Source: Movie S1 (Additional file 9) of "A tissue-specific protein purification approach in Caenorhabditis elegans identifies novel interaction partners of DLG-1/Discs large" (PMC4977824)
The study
The authors develop a way to purify protein complexes from chosen tissues of the nematode Caenorhabditis elegans, using tissue-specific biotinylation of tagged proteins and mass spectrometry, and then follow up individual candidate proteins.

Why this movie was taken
It is part of the description of one previously uncharacterised candidate, MAPH-1.1 (F32A7.5). GFP was inserted at the start of the endogenous maph-1.1 gene by CRISPR/Cas9, so the grey signal reports where GFP::MAPH-1.1 is in the living worm. There is a single panel, and no treatment is mentioned. The caption says body wall muscle cells; it does not say whether every part of the field is muscle, nor give the worm's stage or orientation. Spinning disc confocal imaging. The printed clock runs from 0 to 120 s over 241 frames, so about 0.5 s per frame. No scale bar; the methods give 110 nm per pixel, about 55 µm across the field if the file was not rescaled.

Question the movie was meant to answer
How is GFP::MAPH-1.1 distributed inside these cells, and does that distribution change over time, and if so how?

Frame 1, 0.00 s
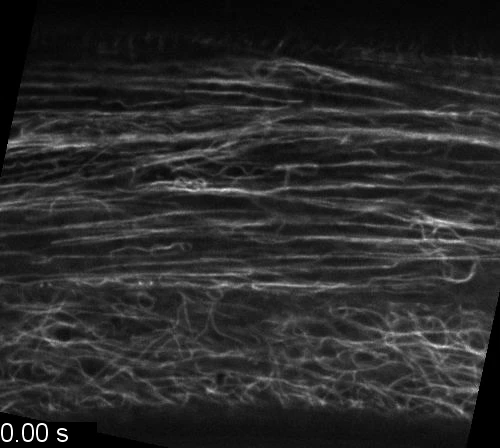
GFP::MAPH-1.1, made at its endogenous level, decorates long filaments in the body wall muscle of a living worm. These mononucleate cells pull on the cuticle through obliquely striated myofilaments anchored at dense bodies. Their microtubules give structural support and tracks for transport, and typically grow and shrink at their ends. MAPH-1.1's name marks it as a microtubule-associated protein homologue, so the filaments are probably microtubules, though no tubulin marker is shown.

In one broad band the filaments run nearly parallel, a micron or two apart, as expected if rows of myofilaments confine them to lanes. Brighter strands probably hold several filaments bundled together. Some filaments leave the lanes, hooking and looping into small tangles; such curves, and the crossings, argue against GFP simply labelling sarcomeres. Alongside lies a disordered meshwork, which could be muscle cytoplasm away from the myofilaments or neighbouring hypodermis; the frame cannot decide.

The protein lines filaments along their length, with little diffuse signal between them and no obvious comet-like enrichment at tips, so most detectable MAPH-1.1 seems to be filament-bound. Sampling every half second for two minutes will test whether this labelled array is stable, or whether filaments extend, shorten, bend or slide.

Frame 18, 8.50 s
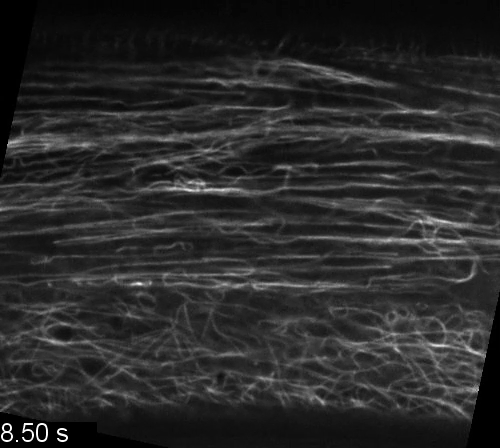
The array keeps its overall layout while individual filaments are remodelled within seconds, as expected of dynamic microtubules on a muscle scaffold that is not contracting noticeably. The thick bundles, the lanes and the cross-bridge between two lanes stay put. One straight filament in the upper lanes, however, pulls back its free end progressively across the interval, losing about 6 µm if the nominal scale holds, or roughly 0.7 µm/s. Its neighbours stay sharp, so a focus shift is unlikely; end depolymerisation is the probable cause, though sliding remains possible. A second lane filament loses its kinked extension midway and then ends bluntly.

Other filaments gain contacts: one oblique filament comes to meet a lane strand, and a filament arches out of the tangle, probably through growth and bending. Loops in the neighbouring meshwork also rearrange.

GFP::MAPH-1.1 coats the filament up to its retreating end without visible tip accumulation, so it apparently leaves as its lattice disappears. This supports lattice binding rather than end tracking.

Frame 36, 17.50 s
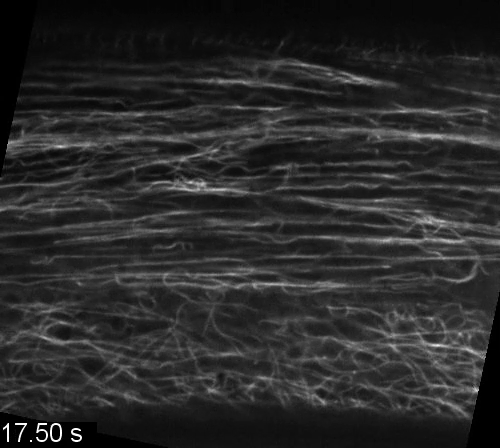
The array is losing filaments selectively: in the same muscle, some labelled ends hold still while others vanish within seconds. At the lane edge next to the meshwork, a bright segment shortens to a dot beside a hooked filament by about 13 s, then disappears, leaving a shorter hook. An isolated fragment nearby also dwindles away, yet the squiggly filament beside it and a blunt-ended lane filament persist, arguing against focus loss or bleaching. Individual filaments therefore probably differ in state, some depolymerising and others paused or stabilised.

In the upper lanes, a filament that sloped across to the neighbouring lane loses its several-micrometre distal stretch, probably by depolymerisation. Others bend: the cross-bridge, previously fixed, now bows into a hook, and the arches of the tangle flatten.

GFP::MAPH-1.1 leaves no lasting deposit where filaments vanish, again favouring lattice binding. The transient dot could be a remnant or overlap, so it is weak evidence for tip enrichment.

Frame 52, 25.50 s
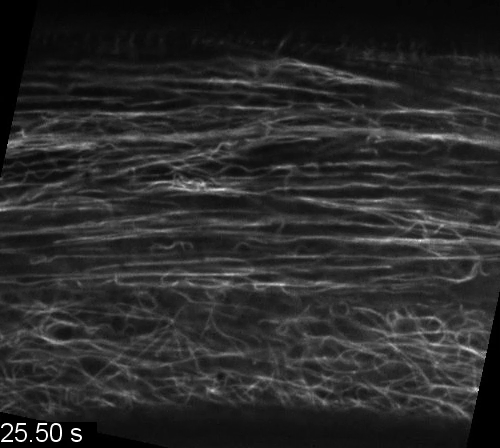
Lost filament is now being replaced as well as reshaped. The filament that shrank back across the upper lanes stops at about 18.5 s. From about 21 s a fainter strand extends along the same path toward the neighbouring lane, by roughly 2.5 µm at about 0.5 µm/s on the nominal scale. The loss had run at about 1.3 µm/s, so this fast shrinkage, pause and slower regrowth resemble microtubule rescue.

In the lower lanes, the compact bright knot near the large hook opens progressively into separate crossing strands. GFP::MAPH-1.1 was therefore probably bright there because filaments overlapped. Motor-driven sliding, elastic straightening or turnover could loosen the knot, and this movie cannot separate these.

The bowed cross-bridge loses the loop at its upper end and thins, but still reaches the lane below. The lane-edge hook is largely gone by the end. The squiggly filament, the blunt-ended filament and the large hook persist, again suggesting individual differences in stability.

In the meshwork, filaments curl into rings about 2 µm across. Such tight curvature probably needs force, perhaps from motors or from growth against an obstacle. GFP::MAPH-1.1 remains along these curved filaments, so it evidently tolerates strong bending.

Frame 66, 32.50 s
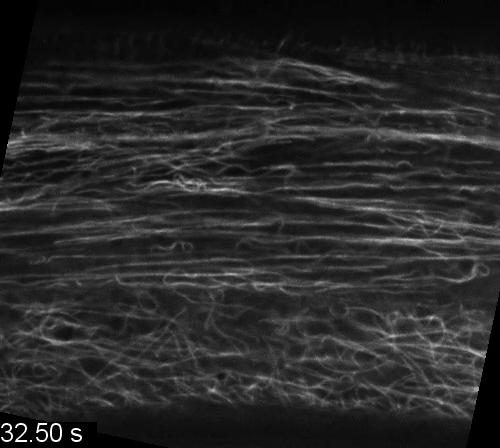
Regrowth and bending now go together in the array. The upper-lane filament that began to regrow keeps extending at about half a micron per second and reaches the neighbouring lane again by about 30 s, so a lost connection is restored within some 15 s. A straight filament in the middle lanes re-forms the small arch at its end that it first raised at about 10.5 s and had flattened by 25.5 s. Because its shaft stays straight, the force probably acts locally, through growth against an obstacle or motors pushing along the lattice.

The large hook, stable until now, changes abruptly: between about 30 and 31.5 s its arm toward the neighbouring lane drops and the end curls into a loop just over a micron wide. Such speed fits release of an attachment or motor-driven curling better than steady growth, though this is a guess. At the lane edge beside the meshwork, a hairpin present since the first frames regains its continuous lower arm by 28 s.

GFP::MAPH-1.1 stays continuous around most bends without collecting there. The exception is a small hooked end in the upper lanes, which brightens about 1.5-fold; a folded or overlapping end would explain this, but local enrichment is possible.

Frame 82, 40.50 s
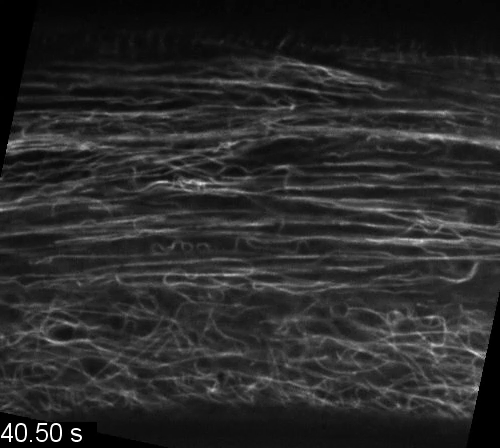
Growth and loss proceed side by side, and growth is the slower process. The regrown upper-lane filament adds about 3 µm more, heading beyond its old end. In the next lane, a straight filament retreats steadily from about 35 s by some 4 µm, at nearly 0.8 µm/s on the nominal scale. From about 37.5 s another filament shrinks along the regrown filament's own lane, leaving a thinner strand. Slow growth and fast shrinkage are typical of microtubules; in resting adult worm epidermis, growing ends average about 0.26 µm/s [PMC7043892], the same order as here.

In the lower lanes, a new curl appears in line with the squiggly filament at 36.5-38 s, lengthening its span by about 2 µm. The curl forms within about a second and is at first separate from the old end. It may therefore have entered focus or belong to a second filament, and buckled growth is only one possibility.

The cross-bridge still spans to the lane below, thin but unbroken. An oblique upper-lane filament loses its distal micrometres, the large hook loses its end loop by about 35 s, and the middle-lane arch flattens, so bends are reversible or short-lived. GFP::MAPH-1.1 stays bright at the small hooked end; elsewhere tips are not obviously enriched.

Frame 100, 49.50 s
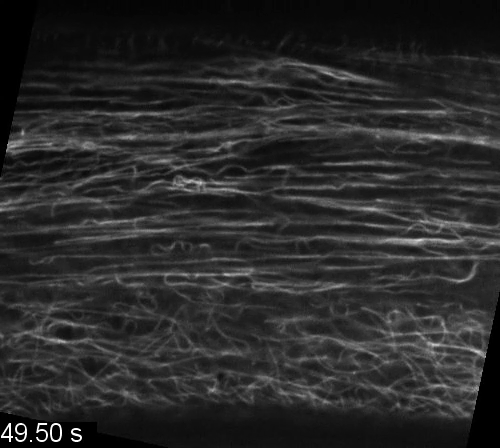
Filaments continue to be exchanged at their ends while bends are stored and released. In the upper lanes, the end that began retreating at about 35 s runs back a further 5 µm or so, and the filament shrinking along the neighbouring lane stops at about 47 s. Meanwhile the regrown filament extends until, by about 44.5 s, it joins a strand on its far side. Lanes thus gain and lose members at the same time.

The squiggly filament stops lengthening; its closed curls open into waves with little net gain in span from about 45 s, probably relaxing elastically or losing a local push. In the bright mid-muscle tangle, looping strands become more distinct, while one arm loses its bright stretch and extends a thinner tail away from the knot. Overlapping filaments sliding apart would explain this, though growth could contribute. Beside it, an arched filament broadens and persists. A hooked tip in the upper lanes flattens or is lost between 45 and 46.5 s.

At another hooked end nearby, GFP::MAPH-1.1 reaches about twice the shaft's brightness at 41.5-45.5 s. The spot then fades by 49.5 s while the filament itself stays. It was therefore a temporary accumulation or a folded end that opened, not permanent tip labelling.

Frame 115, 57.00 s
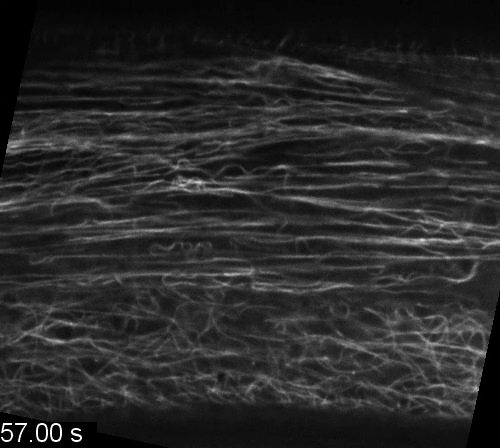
The muscle array continues to exchange filaments at their ends. In the upper lanes, a straight filament holds its end until about 52 s, then retreats steadily by some 4-5 µm, about 1 µm/s on the nominal scale. Just beside it, the filament that had regrown and joined a distant strand is also cut back from about 54 s, at about 1.2 µm/s. The same path has therefore shown loss, slow regrowth and loss again, which resembles microtubule catastrophe and rescue far better than sliding. GFP::MAPH-1.1 is bright at the first retreating end in the last frame, but a faint curved strand lies just beyond, so overlap could explain it. In the middle lanes, a faint strand slowly extends, so growth continues too.

Lower down, the brightest stretch of a thick strand shortens from one side and dims while a thinner filament persists beneath it. The bundle has probably lost part of one member, meaning that bundles are not wholly static.

Bending also runs both ways: a kink in a mid-lane filament flattens, while a small curl appears above the bright tangle. The squiggly filament tightens again into closed curls with little change in span, so its earlier opening was not lasting relaxation; it is probably still under fluctuating force.

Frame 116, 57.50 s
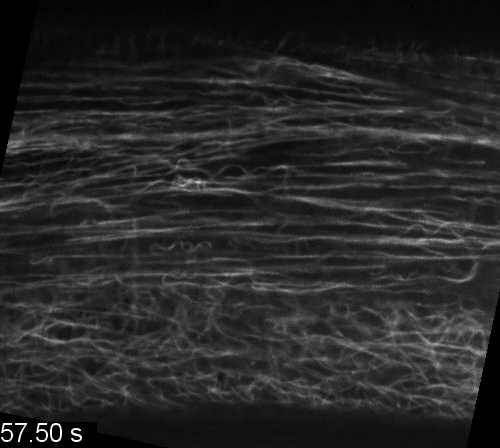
The labelled array does not clearly change over this half second: the thick bundles, the tangle with its neighbouring arch, the large hook and the lane-edge hairpin all keep their positions. Even an end retreating at the nearly 1 µm/s estimated earlier would move only about 0.5 µm here, so stillness over one sampling step does not mean that the filaments have stopped turning over.

GFP::MAPH-1.1 looks fainter and less crisp on many muscle filaments and across the meshwork at once. Such a simultaneous loss of detail points to focus or image compression rather than the protein leaving its filaments. The bright stretch of the lower bundle also dims without clearly shortening, so this frame adds no evidence that a bundle member is being lost.

The squiggly filament keeps its span. Its last curl looks more open, perhaps through elastic fluctuation, but the softer image makes that uncertain.

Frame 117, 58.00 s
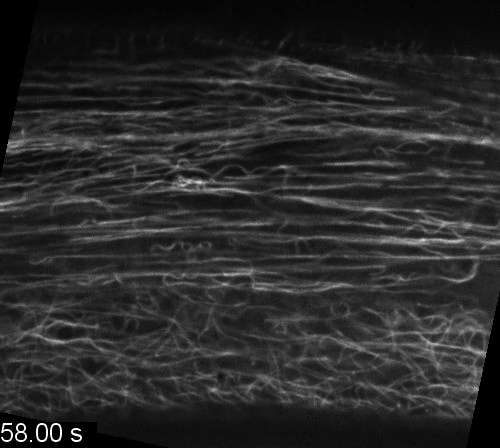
The labelled array shows little remodelling over half a second: the tangle, its neighbouring arch, the large hook and the lane-edge hairpin all stay in place. Only the regrown upper-lane filament still shortens, its end now about a micron behind its position at 57 s. GFP::MAPH-1.1 is crisp again on muscle and meshwork filaments together, far too uniformly for protein rebinding, which confirms that the previous softness was an imaging effect. The last curl of the squiggly filament also looks tightly bent again, so its apparent opening at 57.5 s was probably not real.

In the lower lanes, the bright stretch of the bundle has regained its contrast and ends abruptly while a dimmer strand continues beyond it. Such a step in GFP::MAPH-1.1 signal fits a short filament overlapping a longer one, although locally denser binding is possible. At one end of this stretch, a labelled filament appears to turn steeply into the next lane, perhaps deflected or held by an unlabelled muscle structure; overlapping ends could look similar.

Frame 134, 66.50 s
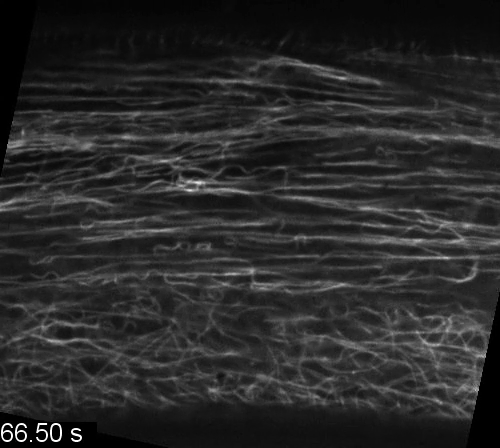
The muscle array again turns over at filament ends while short stretches buckle. In the middle lanes, a bright straight strand loses brightness along its length up to about 63 s yet keeps a thin filament along the same path, so it has probably lost one of several overlapping filaments. Just beside it, the arch attached to a small ring fades by the end while the ring itself remains. A faint strand whose near end approaches that ring loses its far end from about 62 s, by some 3.5 µm at about 0.8 µm/s on the nominal scale, probably by depolymerisation.

Bending continues: a forked end in the upper lanes becomes a small upright hook by 63.5 s, a wavy stretch appears at the lane edge, and a mid-lane end curls into a loop. Elsewhere in the upper lanes a V-shaped bend straightens, so bending remains reversible. The squiggly filament stays tightly folded with little change in span, suggesting sustained confinement or load.

The steep link between the two lower lanes persists, favouring a truly deflected filament over chance overlap. GFP::MAPH-1.1 still follows filament shape, with no clear tip accumulation.

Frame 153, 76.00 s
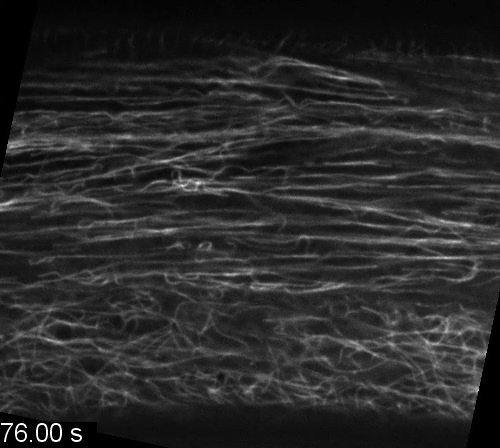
The labelled array is now losing several of its long-lived bends, so bent filaments can persist for tens of seconds and then go quickly. The squiggly filament, long stable, loses one end by about 71 s, and a gap opens in its middle, leaving two curled pieces. Severing or local depolymerisation could explain this, but an arc leaving the focal plane could too. In the middle lanes, the small ring opens to a short strand by 68-69.5 s and then disappears, probably uncurling before depolymerising. The faint strand beside it stops shrinking at about 69 s. The steep link between the lower lanes leans over by 76 s but still joins them, so that deflected filament stays held.

Other filaments gain reach. From about 69.5 s, the tapered bundle's end sends a bent extension into the neighbouring lane, probably by growth, and a mid-lane stub becomes a taller arch. Above the bright tangle, loose crossings give way to a long, straight oblique strand. GFP::MAPH-1.1 follows these changes without obvious collection at ends.

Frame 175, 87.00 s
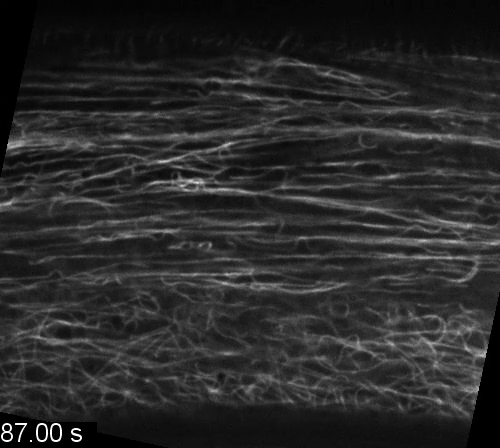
Filaments now shorten more slowly at some ends while others buckle and release between fairly stable bundles. In the lower lanes, the blunt-ended filament that had held for over a minute starts to shrink at about 77 s and loses some 4 µm, at only about 0.4 µm/s on the nominal scale. A short upper-lane filament is worn away from one end over the same period. This is less than half the speed of earlier retreats, so a different type of end, or partial stabilisation, is possible.

The two pieces of the squiggly filament draw into a near-continuous chain of curls by 87 s. An arc may simply have left the focal plane, although regrowth across a real gap remains possible.

In the upper lanes, a sharp V-shaped bend flattens by about 81.5 s, probably as stored bending relaxes. Below the thick bundle, a small mark at 79.5 s becomes a C-shaped curl by 83.5 s and persists, consistent with an end growing against resistance or entering focus already curved. The strands of the tapered bundle separate while a tip beside it reaches slightly farther, suggesting sliding or growth of individual members.

The large hook persists. GFP::MAPH-1.1 outlines the new curl fairly evenly, without an obvious bright tip.

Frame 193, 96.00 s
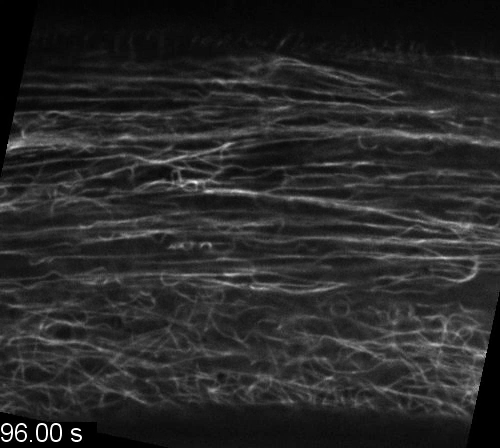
The muscle array mainly trims and straightens existing filaments while its thick bundles hold. In the upper lanes, a strand that ran on beside its neighbours loses its distal 4-5 µm by about 94.5 s and now ends in a slightly splayed tip, probably because its members depolymerise to different points. At the other end of the muscle, a curved strand dims between about 90 and 91.5 s but keeps a faint filament along its path, again consistent with losing one overlapping member.

Below the bright tangle, the bundle brightens over a stretch that now begins abruptly. A filament sliding or growing into overlap could do this, as could a local rise in GFP::MAPH-1.1 binding. Short upright links become clearer between the oblique strands and the tangle, perhaps as slack loops straighten under tension.

The squiggly filament keeps its span while a closed curl opens into an arch, and the C-shaped curl partly unbends, so neither bend is locked. GFP::MAPH-1.1 remains on filaments, without lasting accumulation at ends.

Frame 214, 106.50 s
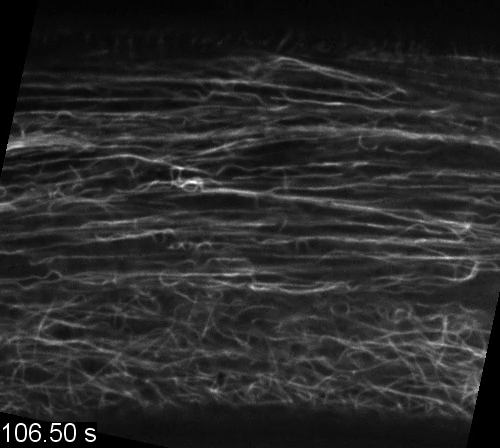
The longest single loss so far strips one member from the upper lanes. A filament end starts to retreat at about 97.5 s and runs back some 9-10 µm by 106.5 s, at about 1 µm/s on the nominal scale. Thinner filaments remain along the same path, so the lane outlasts its members. GFP::MAPH-1.1 is bright where this end passes other filaments, as overlap would predict.

The crossing above the bright tangle also comes apart, so even a long, straight strand lasts only tens of seconds. Its upright link toward the tangle fades by about 101-103 s. Between about 103 and 105 s the oblique strand loses a stretch beside the crossing, leaving an isolated distal piece. The loss is about as fast as the quickest earlier retreats, but a gap with a surviving far piece also suggests severing, overlapping filaments or a stretch leaving focus. The filament it crossed survives and now runs past the tangle, whose small loop stays bright, probably through overlap.

Elsewhere, filaments buckle: one in the lower lanes bows into a flat-topped arch, an upper strand gains a stepped bend, and the end of the tapered bundle curls. The squiggly filament keeps its span as its curls loosen. GFP::MAPH-1.1 leaves no deposit in the gap.

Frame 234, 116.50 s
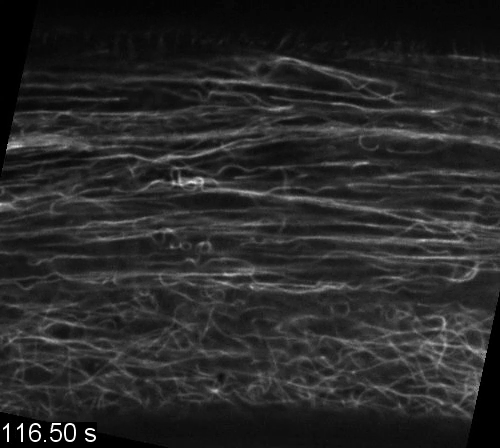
The crossing above the bright tangle is rebuilt in reverse, so both of its filaments are changeable. The oblique strand lost earlier is restored by about 113 s and again meets the opposing filament. The gap seems to close from the crossing side at about 0.5 µm/s on the nominal scale, close to the regrowth seen before, so regrowth is the likeliest cause, though a free arm swinging into line or returning to focus could contribute. The opposing filament, which had survived, loses its arm past the tangle in a steady retreat ending at about 110 s, probably by depolymerisation.

In the upper lanes the long retreat that began at 97.5 s runs on to about 112 s, removing some 14 µm in all. Another long filament starts to shrink at about 109 s and recedes by roughly 5-6 µm, more slowly after 113 s, without regrowing; neighbours hold, so depolymerisation fits best. One strand of the pair near the muscle edge kinks inward and their shared tip splays into a fork, as though the members slip or buckle separately.

The squiggly filament separates into rings only by 116.5 s; given its earlier apparent break and rejoining, I would not call this severing. GFP::MAPH-1.1 covers the restored stretch without a bright tip.

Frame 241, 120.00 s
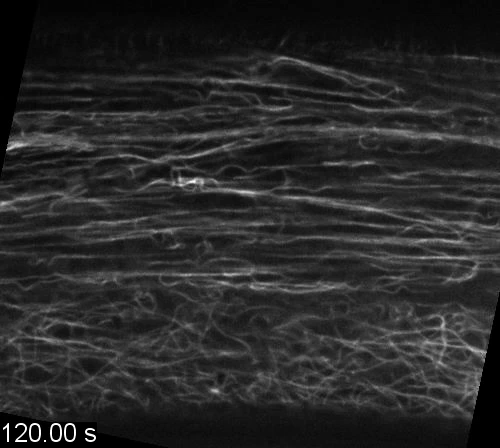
The muscle array ends the movie still turning over, its thick bundles and rebuilt crossing in place. In the upper lanes, the long filament that began shrinking at about 109 s retreats by another 3 µm or so, about 0.9 µm/s on the nominal scale. Adjacent filaments hold, so end depolymerisation remains likely. Farther along the upper lanes, a bright strand loses brightness from its opposite end, so ends facing either way along the muscle can shorten. The short bright stretch beyond the tangle instead lengthens slightly, through growth or sliding.

The squiggly filament disintegrates further: its middle ring fades between about 117 and 118 s, leaving a fragment and a changing loop. Real loss is now more plausible than at 116.5 s, though earlier reconnection keeps defocus possible. The large hook opens into a thinner J, and a peaked bend relaxes into an arch.

GFP::MAPH-1.1 therefore stays spread along probable microtubules. Bright spots at a few ends, bends and crossings can last many seconds, but they are not a regular mark of tips. Its distribution changes mainly as filaments grow, shrink, bend or slide; exchange of individual molecules cannot be seen here.

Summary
GFP::MAPH-1.1 coats long filaments, probably microtubules, in resting body wall muscle. They run nearly parallel, perhaps because myofilament rows guide them, beside a disordered meshwork that may be hypodermis or deeper muscle cytoplasm. Thick bundles and the lane layout last all 120 s, but individual filaments turn over within seconds. Straight filaments retreat by 4-14 µm, mostly at 0.7-1.3 µm/s (nominal scale), at 0-15, 12-18, 35-47, 52-60, 97-112 and 109-120 s, while neighbours hold. Growth is slower, about 0.5-0.6 µm/s: one upper-lane filament shrinks from 12 s, stops at 18.5 s, regrows from 21 s past its old end, and is cut back again from 54 s. This fast loss, slow growth and rescue is what dynamic microtubules do. A few ends shrink more slowly (about 0.4 µm/s at 77-88 s). Bends form and release throughout: the large hook curls at 30-31.5 s and uncurls by 35 s. Bundles also lose single members. The muscle thus keeps a lasting scaffold made of changeable filaments.

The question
The movie answers this partly. GFP::MAPH-1.1 lies along the length of filaments, with little diffuse signal and no general enrichment at tips, from 0 to 120 s. Occasional bright spots occur; one hooked end brightens from about 27 s to twice its shaft at 41.5-45.5 s, then fades by 49.5 s. The distribution changes as filaments shorten, extend, bend or slide; shortening is clearest at 0-8.5, 52-57 and 97-112 s, and growth at 21-34 s. The overall pattern persists, and the uniform softening at 57.5 s was an imaging effect. Without a tubulin marker, the filaments' identity is inferred from form, behaviour and the protein's name. Binding and unbinding cannot be seen here, but in the study's bleaching movie of hypodermis more than half of the bleached signal returns within about 20 s, so the protein there exchanges quickly. The meshwork's cell type remains undecided.

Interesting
First, neighbouring filaments differ in stability: one blunt end holds for over a minute while others shrink, pause and regrow. The lengths and speeds are fairly certain, the causes less so; tubulin modifications, end capping or MAPH-1.1 density could contribute. Imaging a tubulin marker and an end-binding protein with GFP::MAPH-1.1, and measuring the same rates with the tubulin marker in maph-1.1 mutants, would test this.

Second, filaments coil into rings about 2 µm across or smaller, and the squiggly filament stays folded for over a minute. The bending is clear, but whether growth against obstacles or motors drives it is a guess. Motor depletion, laser cutting and fast z-stacks would separate force from defocus.

Third, labelled filaments run parallel in one region and tangled in the next. Earlier work on another microtubule-associated protein in this muscle found filaments in rows aligned with the dense bodies near the cell surface and criss-crossing deeper in the cell [PMC2642796]. That supports guidance by the contractile lattice, but the study's other movies show similar tangles in hypodermis beside muscle. Muscle-specific GFP labelling with a dense-body marker would decide, and sarcomere mutants would test guidance.

